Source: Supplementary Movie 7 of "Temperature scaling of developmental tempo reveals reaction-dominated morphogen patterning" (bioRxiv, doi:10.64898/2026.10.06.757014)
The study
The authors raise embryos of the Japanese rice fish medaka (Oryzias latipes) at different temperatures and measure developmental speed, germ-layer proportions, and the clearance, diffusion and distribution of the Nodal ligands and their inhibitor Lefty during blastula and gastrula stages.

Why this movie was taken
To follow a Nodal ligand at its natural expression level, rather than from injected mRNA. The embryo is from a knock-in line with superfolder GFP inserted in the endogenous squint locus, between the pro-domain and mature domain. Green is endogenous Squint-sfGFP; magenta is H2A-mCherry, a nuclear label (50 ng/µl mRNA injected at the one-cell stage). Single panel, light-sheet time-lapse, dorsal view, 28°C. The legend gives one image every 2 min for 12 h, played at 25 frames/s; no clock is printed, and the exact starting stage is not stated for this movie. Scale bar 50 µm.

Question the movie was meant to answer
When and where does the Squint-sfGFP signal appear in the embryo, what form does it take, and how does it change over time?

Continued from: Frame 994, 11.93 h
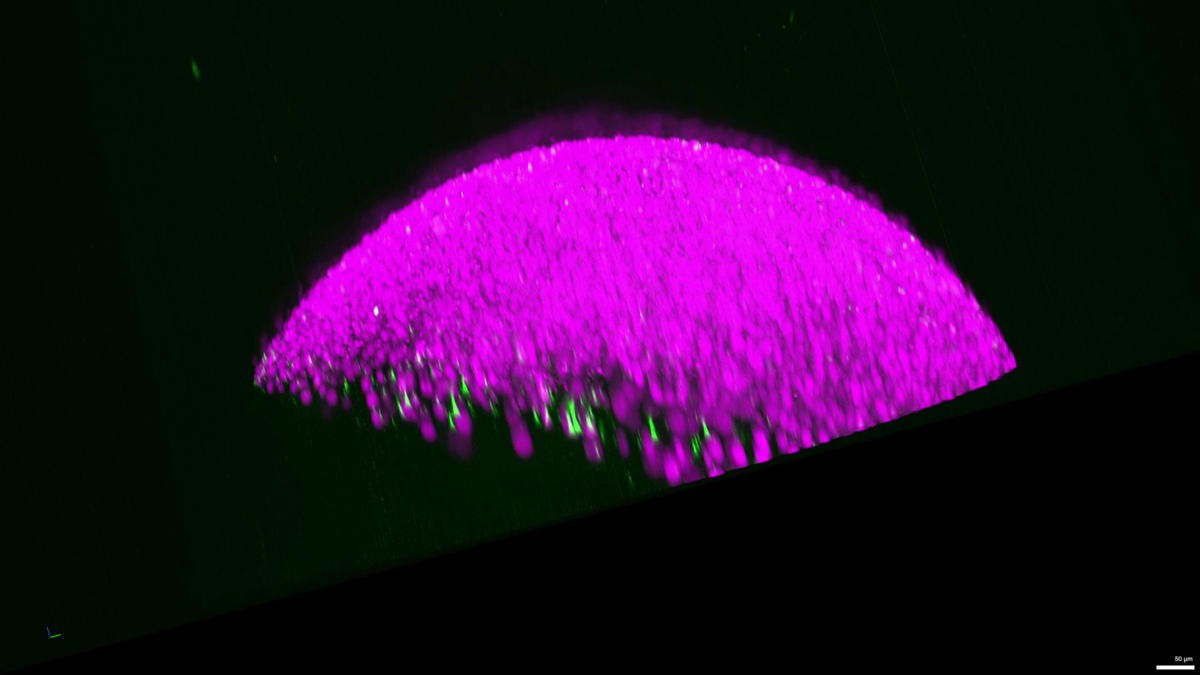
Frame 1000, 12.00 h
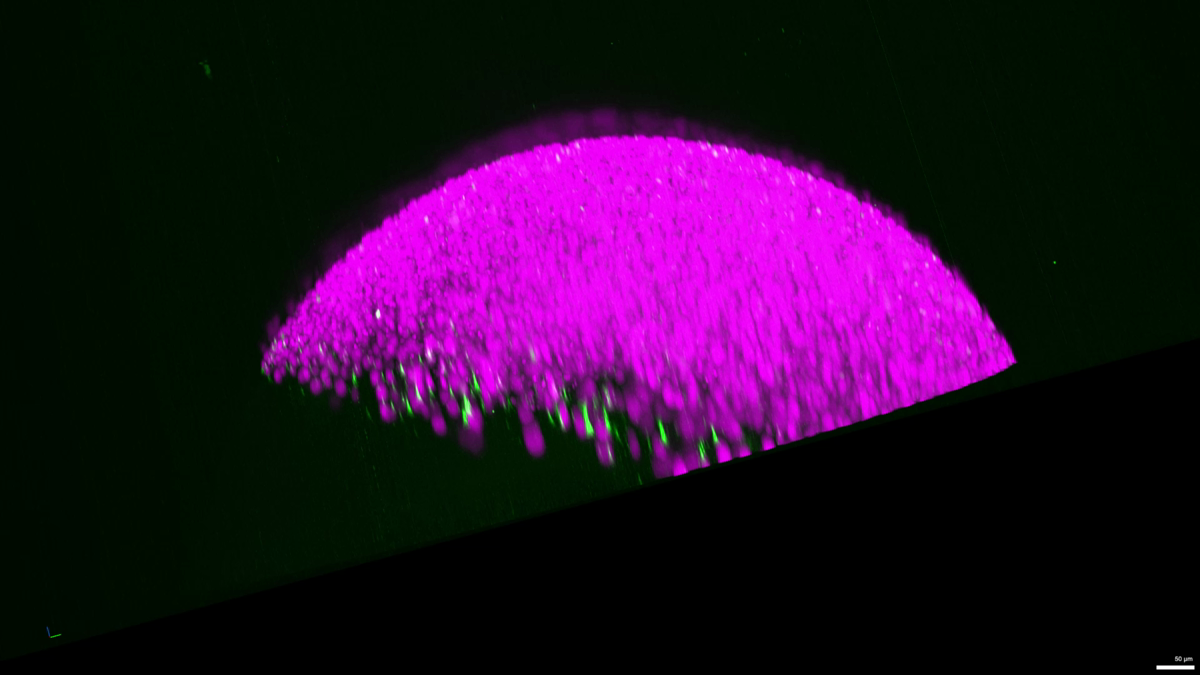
Squint remains in sparse clumps among the large marginal nuclei, and these few minutes show no clear gain or loss. The strongest clump looks slightly narrower, but focus or angle could explain so small a change.

The clumps and neighbouring nuclei shift together by roughly 15–20 µm toward the clipped flank, while the speck on the cap barely moves. The ligand-rich structures are therefore carried with the marginal tissue, which could reflect rotation, tilt or local deformation. Rhythmic contractions of the surface layer are known in medaka, but this single shift does not demonstrate one.

Across the movie, endogenous Squint appears at the margin, builds into a granular band before obvious epiboly, peaks at about 5 h while the blastoderm is spreading, then breaks into clumps and declines. Animalward puncta stay within several cell rows, consistent with a short-range pool, but signalling range, processing state and dorsal identity remain unresolved.

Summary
Squint is a secreted Nodal ligand. In fish generally, Nodal from the margin induces mesendoderm, and the Lefty it induces limits its range. Here the margin accumulates Squint while the cap is nearly still. Specks at 0 h become a dotted row by 0.5 h, a near-continuous band by 1.5 h and a thick granular line by 3.1 h, so accumulation outpaces loss. The blastoderm then spreads over the yolk, clearly from about 3.8 h, carrying the Squint domain with it; its edge advances about 90, 110 and 85 µm in successive 1.5 h intervals from 4.6 h. Yolk syncytial nuclei move with the edge from the start, slightly less far, which fits mechanical coupling. Total Squint peaks at about 5 h, falls by roughly 40–45% by 7.7 h and to about a third of the peak by 9.2 h. The band breaks into clusters from 5.4 h and separate clumps by 7.7 h. Individual clumps also dim, so dilution by spreading is probably not the whole explanation; clearance probably overtakes production, although bleaching was not controlled. A few clumps remain among large marginal nuclei at 12 h. Tilt and clipping make late epiboly unreliable to measure.

All times assume a 12 h run. The file contains only about 240 distinct images, which at the stated 2 min would span 8 h, so times could be a third shorter and rates 1.5 times faster. The order of events is unaffected.

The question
Partly answered. Squint-sfGFP becomes convincing at the blastoderm margin between 0.25 and 0.5 h, counted from movie start because the stage is unknown. It forms a granular band with puncta reaching several cell rows animalward (1.5 and 3.06 h), then rounded, roughly cell-sized bodies (4.6 h), peaks at about 5 h, and becomes clusters and clumps (6.2 and 7.71 h). It declines to sparse remnants (10.74 and 12.00 h); the unclipped flank also loses signal. Place and time course are clear on the visible side, except that the strong nuclear label can mask weak ligand in the cap. The movie does not separate precursor from mature ligand, or intracellular from extracellular signal. Nor does it establish signalling range or dorsal identity, and late loss on the clipped flank is uninformative.

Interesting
A tongue of a few nucleated marginal cells projects vegetally from 0 h, loads with Squint, looks like a ring by 6.2 h and is absorbed by 7.7 h. It is continuous with the edge, so it is more likely irregular margin than a detached forerunner-like group. Its presence is fairly certain, its identity is not. Membrane labelling, sox17 staining and photoconversion tracing would test this.

Diffuse haze over the yolk strengthens until about 4 h, surrounds and spares the syncytial nuclei, then streams vegetally from about 5 h and becomes a faint glow that wanes after 6.5 h. In the temperature-comparison movie, which appears to use the same reporter, another 28°C embryo repeats the sequence, and an 18°C embryo gains similar haze after its marginal signal. It is therefore reproducible and timed to development. Transient syncytial Squint, known at transcript level in zebrafish [PMC2873407], is a reasonable reading; confidence is moderate for a syncytial location and low for Squint itself. Untagged siblings and squint in situ hybridisation would decide.

From 6.2 h, the strongest Squint lies behind the leading edge, and by 9.2 h it lies beyond the dense cell sheet, with some clumps outlasting neighbours. The carriers may be enveloping or syncytial layer, front-most deep cells or internalised cells that still make or retain ligand; confidence is moderate for the pattern and low for the cause. Squint transcript imaging, a photoconvertible tag and optical sections with membrane and syncytial markers would help.

